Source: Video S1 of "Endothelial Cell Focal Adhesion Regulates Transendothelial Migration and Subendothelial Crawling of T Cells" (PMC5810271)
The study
The authors use label-free microscopy to film interactions between T cells and a monolayer of mouse brain endothelial cells (bEnd.3) grown on gelatin-coated glass coverslips, and ask how endothelial adhesion to the substrate relates to T cell behaviour. The T cells are activated DO11.10 mouse T blasts.

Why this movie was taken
It is a representative example of one T cell followed over time, marked by a yellow star; yellow letters are the authors' stage labels. In the shear-chamber protocol, the monolayer is treated with TNF-α (10 ng/ml, 4 h) and SDF-1α (10 min), T cells are perfused in, then medium flows at 2 dyne/cm². Left panel: differential interference contrast (DIC). Right panel: interference reflection microscopy (IRM) of the same field, with no fluorescent label; black means membrane within about 15 nm of the substrate, gray about 15-100 nm. The endothelial layer itself also gives an IRM pattern. Frames 20 s apart, 00:00 to 10:00 (mm:ss). Scale bar 10 µm.

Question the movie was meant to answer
How do the marked T cell's position, shape and appearance in DIC and IRM change over time, if at all, relative to the endothelial layer and the substrate?

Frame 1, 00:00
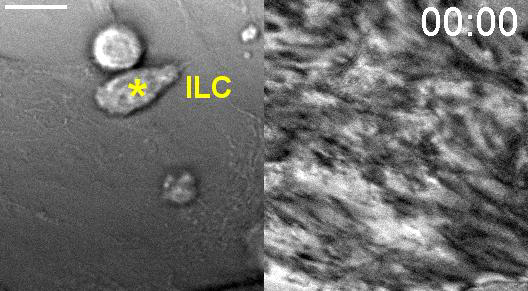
The system is a model vessel wall. A bEnd.3 brain endothelial monolayer grips gelatin-coated glass, and activated T cells sit on its upper, lumen-like surface. From other work, TNF-α raises endothelial ICAM-1 and VCAM-1, while SDF-1α signals through CXCR4 to activate T cell integrins. LFA-1 and VLA-4 can then hold a T cell against flow while actin drives it across the endothelium in search of an exit. To get beneath the layer, it must pass between or through endothelial cells and fit into the narrow space above the substrate, where endothelial adhesions may stand in its way. The movie tests this by pairing the T cell's shape in DIC with membrane-to-glass distance in IRM.

At the start, the starred T cell is already polarized, about 14 µm long with a broad end and a tapered end, and it stands out in relief above the monolayer. The label ILC probably means intraluminal crawling, though one frame cannot show movement or which end leads. A rounder neighbour touching it appears unpolarized. In IRM, the endothelium makes dark and gray oblique streaks, consistent with close adhesions separated by more raised membrane. No distinct T cell footprint interrupts them beneath the starred cell, which fits a cell still on the apical side.

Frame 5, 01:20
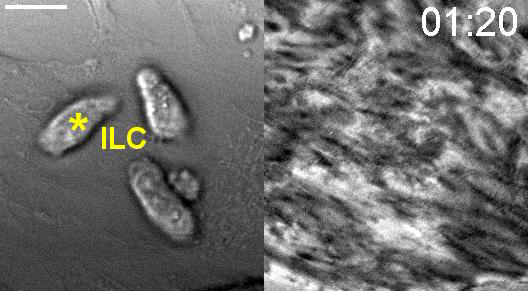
The starred T cell is crawling over the apical endothelial surface, covering about 11 µm in 80 s, or roughly 8 µm/min. Its broad end leads and its narrow end trails, which settles the polarity left open earlier: the front is probably an actin-driven lamellipodium, and the tail a uropod pulled in by myosin contraction. Integrins must grip and release ICAM-1 or VCAM-1 quickly to allow this pace.

The rounded neighbour polarizes by 00:40 and crawls off in a different direction, while a third T cell enters and heads roughly opposite to it. Flow alone would not carry cells along such divergent paths, so this is active migration.

In DIC the starred cell keeps its strong relief, and in IRM no distinct footprint travels with it; the endothelial streaks along its path stay largely intact. It therefore appears to remain above the monolayer, without visibly disturbing the endothelium's grip on the glass.

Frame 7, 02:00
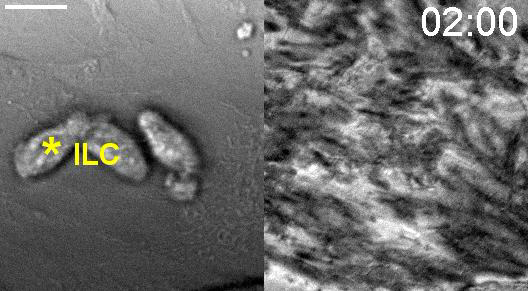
The starred T cell keeps crawling over the apical endothelial surface, its front advancing about 6 µm in 40 s, close to its earlier pace. By 01:40 its rear has narrowed into a knobbed tail, consistent with a uropod: actomyosin contraction probably squeezes the rear and helps peel integrin bonds from the endothelium while new ones form at the front.

The third T cell crawls at roughly twice that speed, and by 02:00 its front meets the starred cell's tail. The starred cell neither turns nor stalls, so the contact has no evident effect on its steering so far; whether the cells truly adhere or merely touch is unclear. A small, irregular body stays nearly still as the third cell leaves it behind, further evidence that the T cells move actively.

The starred cell keeps its DIC relief, and IRM still shows no matching footprint. Its front has apparently not breached the monolayer, and the endothelial adhesions remain broadly intact.

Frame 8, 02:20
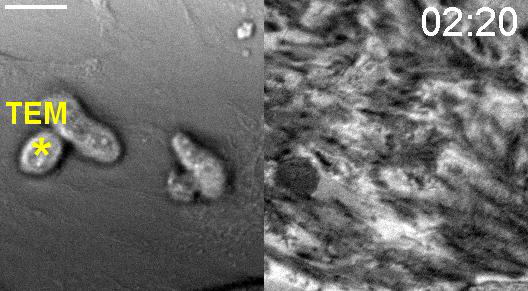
The starred T cell has begun to cross the endothelium, as the authors' new label, TEM (probably transendothelial migration), also indicates. Within 20 s its body shortens from about 15 µm to 8 µm and loses its tail in DIC, while an even, dark gray disc about 7 µm wide appears in IRM. The disc lies under and slightly ahead of the body, so the leading edge has probably breached the layer and spread beneath it, within roughly 15-100 nm of the glass, while the rest still stands in relief above.

Until 02:00 this patch was mostly pale, with only a few dark streaks at its edges, so the T cell enters where the endothelium had few close contacts and probably needs to displace little of it. A smoother, paler patch beside the disc could be more T cell lamella or lifted endothelium. The streaks persist elsewhere, and the third T cell, still touching the starred one, leaves no such disc, so the footprint is not simply a cell resting on top. Whether the route runs between or through endothelial cells is not resolved.

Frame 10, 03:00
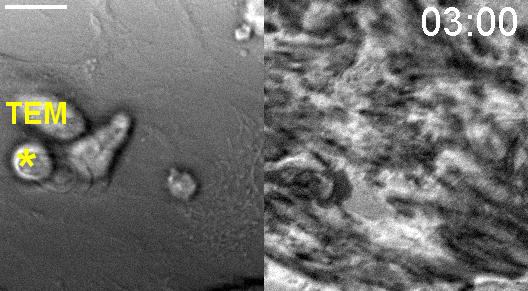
The starred T cell is still mid-crossing, pushing a thin lamella beneath the endothelium while its bulk waits above. Its footprint roughly doubles in width, from about 7 to 14 µm, and the front advances near 8 µm/min, close to the earlier crawling pace. The apical body rounds up to about 6 µm but keeps its relief. The lamella has turned back from the original crawling direction and shows in DIC as faint, low ridges beside the body.

Behind a smooth, dark gray leading crescent, the footprint becomes mottled, probably because the T cell's underside folds or varies in height. The paler patch keeps just ahead of the crescent. It spreads over endothelium that was already pale and merely loses its fine texture, as if a loosely held sheet is being raised to an even height; a thin T cell protrusion remains possible.

By 03:00 another T cell lies beside this lamella. If it is the one that left the small, stationary body, it covered about 17 µm in 20 s, several times crawling speed, so it was probably dragged by flow and re-attached; it could also be a newcomer. The lamella appeared before it arrived, so the footprint belongs to the starred cell.

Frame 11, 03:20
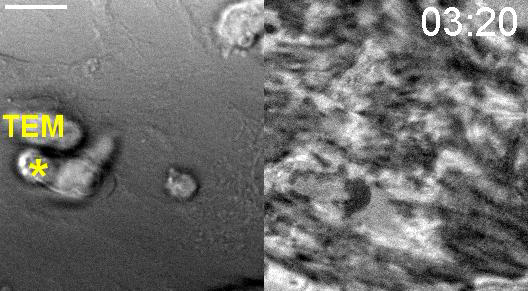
The starred T cell keeps driving its front beneath the endothelium, and its bulk is probably starting to follow. The leading edge advances about 3 µm in 20 s, roughly 9 µm/min, so it holds its pace. Its crescent is now a compact, even, dark patch about 4 µm wide, consistent with a thin front pressed close to the glass. Behind it, the mottled footprint becomes smooth and almost as light as the pale zone ahead, so the underside there has lost close contact. Because ground the T cell held 20 s earlier can look this pale, a raised T cell lamella and lifted endothelium cannot be told apart by their gray level.

In DIC, the round apical body stretches toward the lamella and keeps its strongest relief only at the rear, as expected if contents are squeezing through a narrow opening. The neighbouring T cell overlaps this route, so I cannot assign the smooth swelling there to one cell. A faint arc just beyond the dark patch, with the paler zone still ahead of it, fits either endothelium lifted before the front or the T cell's own thin edge; the streaks farther away persist.

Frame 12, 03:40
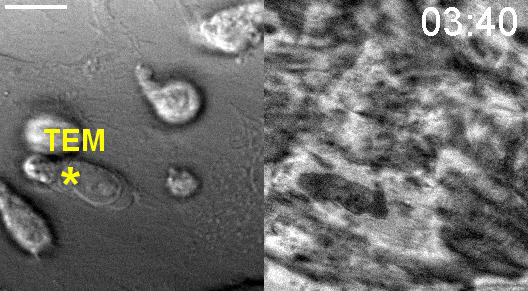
The starred T cell now has much of its body beneath the endothelium, leaving a granular apical remnant about 5 µm wide at the rear. The rest has lost its high relief and appears in DIC as a flat, smooth-edged oval, as expected for a cell squeezed between endothelium and glass. Contact lost behind the front returns, so the footprint is again a nearly continuous dark patch, about 15 µm long and 5 µm wide, and the front gains another 3 µm. Actin probably pushes that front while actomyosin contraction at the rear drives cytoplasm through the opening.

A smooth inner contour, holding a few round bodies like nucleoli, fills the width of the flattened part. It is probably the nucleus, which would mean the largest and stiffest organelle has already crossed and the granular remnant holds other organelles. Without a nuclear stain this stays an inference.

The dark front roughly matches that inner contour, while a fainter outer rim lies about 2 µm ahead, over the pale zone. The rim may be the T cell's thin, slightly raised edge or endothelium tented before it. The overlapping neighbour has left, so the swelling at 03:20 was probably mostly that cell.

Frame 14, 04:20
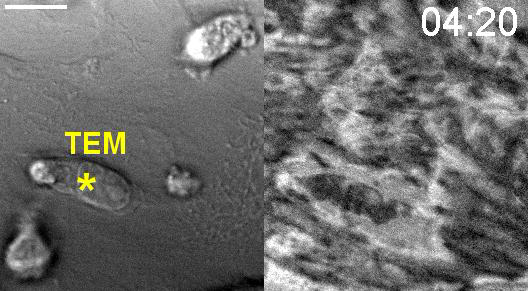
The starred T cell has slowed in mid-crossing and is drawing in its rear rather than extending rapidly beneath the endothelium. Its front gains only about 1-1.5 µm in 40 s, or roughly 2 µm/min, while the apical remnant shrinks from about 5 to 4 µm and moves slightly forward. Actomyosin contraction is probably forcing the remaining cytoplasm through the opening. A line across the flattened body in DIC is the rear arc of the inner contour, which at 04:00 closes into an oval about 9 µm long; this is probably the back of the nucleus, with the granular cytoplasm still to come behind it.

The inner contour closes on the outer rim, which hardly moves, as if the nucleus is being pushed up to a nearly stationary leading edge. If the rim is instead raised endothelium, the cell is filling a pocket already open. The footprint stays about 16 µm long but grows mottled, especially toward the front, so membrane-to-glass spacing still fluctuates.

Two neighbouring apical T cells vanish, one within 20 s, perhaps detached by flow, while the partly submerged cell stays in place.

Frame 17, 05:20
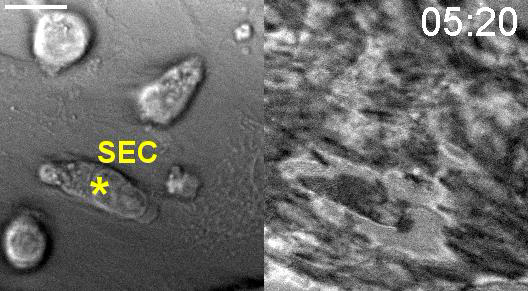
The starred T cell is switching from squeezing through the endothelium to crawling beneath it, matching the authors' label SEC (probably subendothelial crawling) from 04:40. The front barely moves at first, then advances at about 6 µm/min, while the rear knob shifts only about 1.5 µm, so the cell stretches from roughly 19 to 21 µm. Actin protrusion has probably resumed at the front while the rear still drags through the opening. The granular knob shrinks to about 3 µm and loses much of its relief, though I cannot tell whether its last part is still apical.

In IRM, dark contact patches re-form at the front and change shape every 20 s, as if the underside repeatedly touches and releases the substrate. The smooth pale zone still lies ahead, over ground with almost no dark contacts even before crossing. The dark streaks at its far edge retreat by less than about 1 µm, so the T cell seems to be following a weakly attached strip and loosening little of the firmly attached endothelium around it.

Neighbouring T cells crawl or round up in high relief without matching footprints, consistent with apical positions.

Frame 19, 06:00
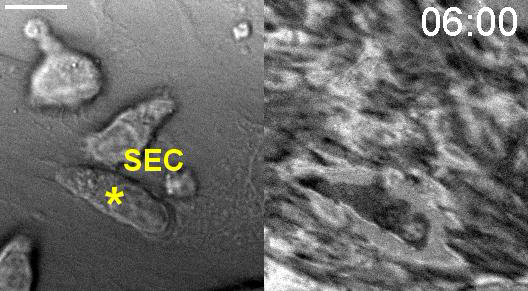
The starred T cell has apparently brought its rear beneath the endothelium and is now crawling there as a whole. The raised knob is still visible at 05:40. By 06:00 it has flattened into a low, granular taper, so the last apical part has probably passed through. The front advances about 3 µm in 40 s (5 µm/min) and the rear about 2.5 µm, mostly in the second half, consistent with the opening releasing its hold as actomyosin pulls the tail in.

In IRM, the front fills in as a continuous dark patch at 05:40, then encloses a lighter spot by 06:00, so ventral contact keeps remodelling. The pale zone still precedes it. A strip of contact behind the DIC rear, where faint lines trail, turns darker than the T cell's own footprint. It may be a thin tail pressed on the glass or endothelium closing down behind the cell.

A neighbouring T cell extends a thin veil, then flattens against the starred cell's flank. It lacks a clear footprint, so spreading on the apical surface is more likely than crossing so far.

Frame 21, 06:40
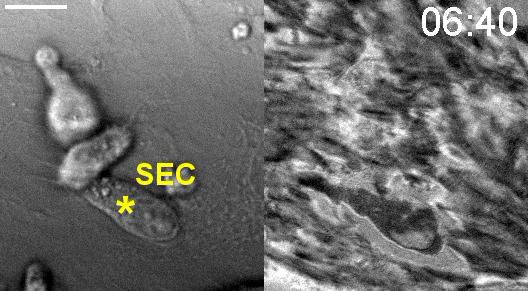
The starred T cell is now crawling under the endothelium mainly by pulling in its rear. The DIC rear moves up about 5 µm while the front gains about 2 µm (3 µm/min), shortening the cell from roughly 20 to 17 µm. Actomyosin contraction probably drives this now that the opening no longer holds the tail. Refractile granules stay clustered at the rear, as expected if organelles gather behind the nucleus.

The footprint remains broad and dark, but a lighter patch grows behind a thin dark crescent at the front. The patch lies below the probable nucleus, not the granules, so the edge may press on the glass while the underside arches up beneath the nuclear region. The pale zone's far boundary hardly moves, so the cell advances into ground that already lacks close contacts. A narrow strip darker than the footprint stays in place behind the retreating rear; its fixed position fits endothelium settling onto the glass, though membrane left by the tail remains possible.

The spread neighbour contracts, regains relief and moves onto the starred cell's rear without a footprint, supporting an apical position. It hides the extreme tip, so the rear's position is approximate. Another follows, trailing a knobbed uropod.

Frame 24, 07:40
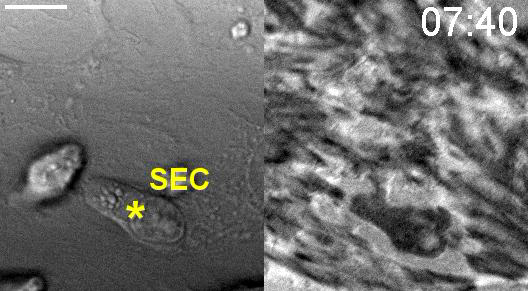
The starred T cell remains beneath the endothelium but has nearly stopped moving. Its front and its rear granule cluster each shift only about 1 µm in 60 s, and its length barely changes, so protrusion and rear contraction are probably roughly balanced or both weak. The refractile granules look larger and more distinct, perhaps vesicles or vacuoles, although a focus change could contribute.

Its ventral contact still remodels. The light spot near the front shrinks by 07:00, enlarges at 07:20 and is mostly replaced by mottled dark contact at 07:40, beneath a blunter, lobed front. The pale zone persists without a clear advance, as expected while the cell stays put.

The dark strip behind the rear fades in place and breaks into ordinary streaks by 07:40, leaving a footprint that matches the DIC body. It did not shorten toward the cell as a retracting tail would, so it was a passing contact, either of endothelium behind the cell or of a detached thread of tail.

The apical neighbour spreads a ragged edge, pulls off the starred cell and rounds up without a footprint; the knobbed one leaves the field.

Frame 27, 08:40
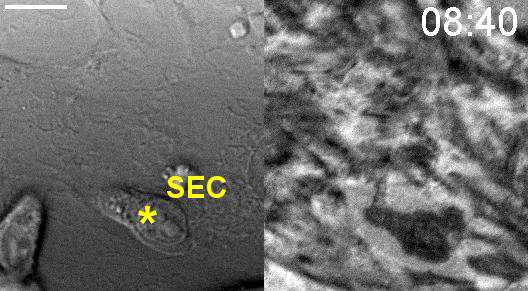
The starred T cell has resumed slow crawling beneath the endothelium, again led by its rear. The tapered end draws in about 3 µm, mostly after 08:00, while the DIC front gains only about 1 µm, so the cell becomes shorter and blunter. Actomyosin contraction is probably outpacing protrusion under the tight endothelial roof.

Ventral contact consolidates: the light spot near the front persists at 08:00, becomes a notch between two dark lobes at 08:20, and narrows beside a broad, nearly even dark patch at 08:40. The underside has probably flattened onto the glass. The area the rear vacates turns an even, pale gray. It was already pale before the T cell arrived but textured, so few close contacts were there to regain; the endothelium over it stays smooth for now.

The rear granules look smaller again, so their earlier enlargement was transient or focal.

The apical neighbour elongates and crawls away at about 11 µm/min without a footprint. The granular body on the starred cell's flank is the near-stationary one present since the start, which the advancing cell has come to lie beside.

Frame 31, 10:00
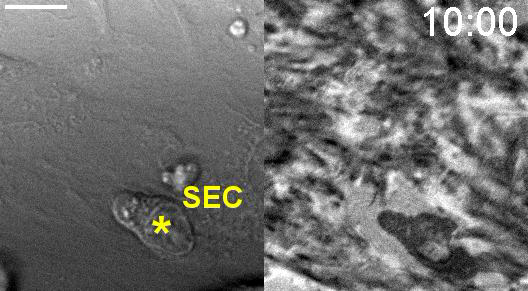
The starred T cell is still crawling slowly beneath the endothelium, and its rear has finished drawing in: between 09:00 and 09:20 the tapered end becomes a smooth, rounded contour. Over 80 s the rear and the DIC front each advance about 1.5-2 µm, so contraction and protrusion are now nearly matched.

Its contact is remodelling from flank to front. The footprint loses its side lobe by 09:20 while dark contact extends about 3 µm forward, beyond the DIC outline. A very thin lamella is likely, but this contact merges with a dark endothelial streak already there, so its limit is uncertain. Behind it, faint rings at 09:40 give way to a lighter spot by 10:00, below the probable nucleus. The underside is probably arching up again, so the flattening at 08:40 was transient.

The vacated area stays smooth and pale for more than a minute. It held few close contacts before the T cell came, so this does not show that adhesions failed to recover, only that the endothelium has not regained its fine texture. A thin strand left behind separates from the cell, perhaps a retraction fibre or endothelial contact. The stationary granular body persists without a clear footprint.

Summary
Activated T cells use integrins to hold and crawl on the inflamed endothelial surface. To get beneath it, they must enter the narrow space where the endothelium grips the glass. From 00:00 to 02:00 the starred T cell crawled apically at about 8 µm/min, already polarized, leaving the endothelial streaks largely intact. By 02:20 it shortened and its front spread beneath the layer as a dark footprint. The front then advanced at a similar pace, probably by actin protrusion, while the apical bulk shrank to a granular remnant of about 4 µm by 04:20; the nucleus had probably crossed before it. Rear contraction probably drove that transfer. From 04:40 (SEC label) the front crawled on. The rear still dragged until about 06:00, when it flattened and the whole cell appeared subendothelial. Crawling then slowed to about 1-3 µm/min, led mostly by rear retraction, and the cell became shorter and blunter by 10:00. Its route ran through a strip where the endothelium had few close contacts from the start; streaks at the border retreated only slightly.

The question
The T cell changed from a high-relief, polarized apical cell with no footprint (00:00-02:00), to a shortened cell with a dark disc below it (02:20), to a flat front with a shrinking raised rear (03:40-04:20). It ended as a low-relief oval over a dark, remodelling footprint (06:00-10:00). The movie answers clearly for the sequence, and for its close contact with the substrate once beneath the layer. It answers only partly for the endothelium: the fine pattern is smoothed around the cell, but unlabelled IRM cannot identify focal adhesions or separate lifted endothelium from thin T cell lamella. The crossing route is unresolved. One untreated example cannot show that endothelial adhesion controls T cell behaviour.

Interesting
A smooth pale zone precedes the T cell front (04:20, 06:40), and a similar area remains behind it (10:00). Before crossing, the path was paler than most of the field, with under a tenth of the early path dark against a quarter of the whole field. The T cell may steer along weakly attached endothelium, or simply have entered there. In the study's other movies, similar smooth patches stay after a T cell or its pseudopod leaves, which favours raised endothelium. In a later study, neutrophils went around intact focal adhesions, whereas transient weakening had been proposed for T cells [PMC8167051]. Moderately sure of the path, unsure of the cause; test with differently labelled membranes plus endothelial paxillin, filmed until recovery.

The T cell slows beneath the endothelium, from about 8 to 1-3 µm/min. Endothelial adhesion may resist its front, which ends near a band of dark streaks. The slowing is clear, the cause a guess; test by weakening or strengthening endothelial adhesions and tracking many cells.

Ventral contact repeatedly darkens and lightens while the cell barely moves (07:00-07:40). The lighter spot lies below the probable nucleus, not the rear granules, so nuclear shape may lift the underside; substrate probing is the alternative. Fairly sure of the fluctuation; test with T cell actin and nuclear labels in TIRF.

